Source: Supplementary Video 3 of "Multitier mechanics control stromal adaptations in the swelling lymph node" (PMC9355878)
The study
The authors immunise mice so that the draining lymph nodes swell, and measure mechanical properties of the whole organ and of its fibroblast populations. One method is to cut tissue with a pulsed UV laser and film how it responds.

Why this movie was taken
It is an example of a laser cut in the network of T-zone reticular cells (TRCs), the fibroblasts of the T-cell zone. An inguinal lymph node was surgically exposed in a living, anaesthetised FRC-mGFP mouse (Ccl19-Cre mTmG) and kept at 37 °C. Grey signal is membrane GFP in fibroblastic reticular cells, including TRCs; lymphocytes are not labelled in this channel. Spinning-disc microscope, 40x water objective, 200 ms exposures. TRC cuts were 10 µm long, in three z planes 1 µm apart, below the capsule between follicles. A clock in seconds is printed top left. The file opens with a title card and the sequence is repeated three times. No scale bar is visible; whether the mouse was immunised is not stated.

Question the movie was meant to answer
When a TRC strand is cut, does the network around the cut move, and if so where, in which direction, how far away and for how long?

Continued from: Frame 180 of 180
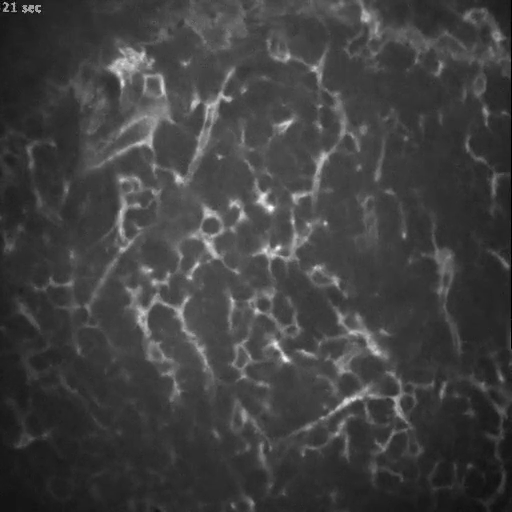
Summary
T-zone reticular cells join into a three-dimensional mesh. From other work, they contain contractile actomyosin and wrap conduit matrix, and the network recoils when cut [PMC9355877]. Membrane GFP shows strands meeting at branch points and closing into loops, some about 10 µm wide if the cut line is drawn to scale. The marked site lies in a GFP-poor gap that is already dark in the first frame, and no later flash or sudden darkening occurs, so the laser probably fired at or just before 0 s. The network hardly moves until about 4 s. The oval loop beside the site then draws back: between about 5 and 18 s its gap-facing wall and the triangular loop joined to it move almost 2 µm away from the cut, while its ring end stays anchored. The gap widens from about 17.5 to 19 µm, then nearly stops by 21 s. The branched cell's internal loop closes in steps from 1 to 18 s while its body stays in place, and one thin process below it loses its lower end. Thin outlines change across the field too, so a depth shift contributes. The repeats show the same recording, not new cuts.

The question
This movie answers the question for the tissue next to the cut, but does not clearly show force spreading. Frames 155 to 158 (1 to 3 s) show no fast recoil. Frames 158 to 177 (3 to 18 s) show the oval loop moving away from the site at roughly 0.1 µm per second, slower than the 0.42 µm per second average initial recoil reported for resting nodes [PMC9355877]; frame 180 shows it settled. Outward movement is found only within about 15 µm and mainly on one side, and it is stronger there than around almost any other point chosen in the mesh. From about 25 to 55 µm the mean is a weak drift toward the cut of about 0.25 µm, within what a focus shift could produce. Without certain pre-cut frames or an uncut control, an early fast recoil could have been missed and the cause is not proven.

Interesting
1. The oval loop waits about 4 s, then retracts slowly from the cut side only. This could be viscoelastic release of tension, a lymphocyte leaving the loop, or a wall tilting through focus. Confidence that it moves is high, that the cut caused it moderate. Fast z-stacks from before the pulse, with sham cuts, would separate these.

2. The second paired loop narrows and then opens on one side while its round neighbour keeps its shape. A lymphocyte leaving or squeezing through could let it collapse, whereas one still inside the neighbour could hold it open. Confidence is low, because lymphocytes are unlabelled. Labelled T cells, imaged in three dimensions with the fibroblasts, would test it.

3. Sheet-like and tubular GFP-positive structures beside the mesh change appearance while their outer positions hold. They may be reticular cells around vessels, moving in depth with pulse or breathing, or lymphatic endothelial cells, which this mouse also labels sparsely. Confidence is low. Labelling endothelium and blood flow, and gating imaging to heartbeat and breathing, would test this.

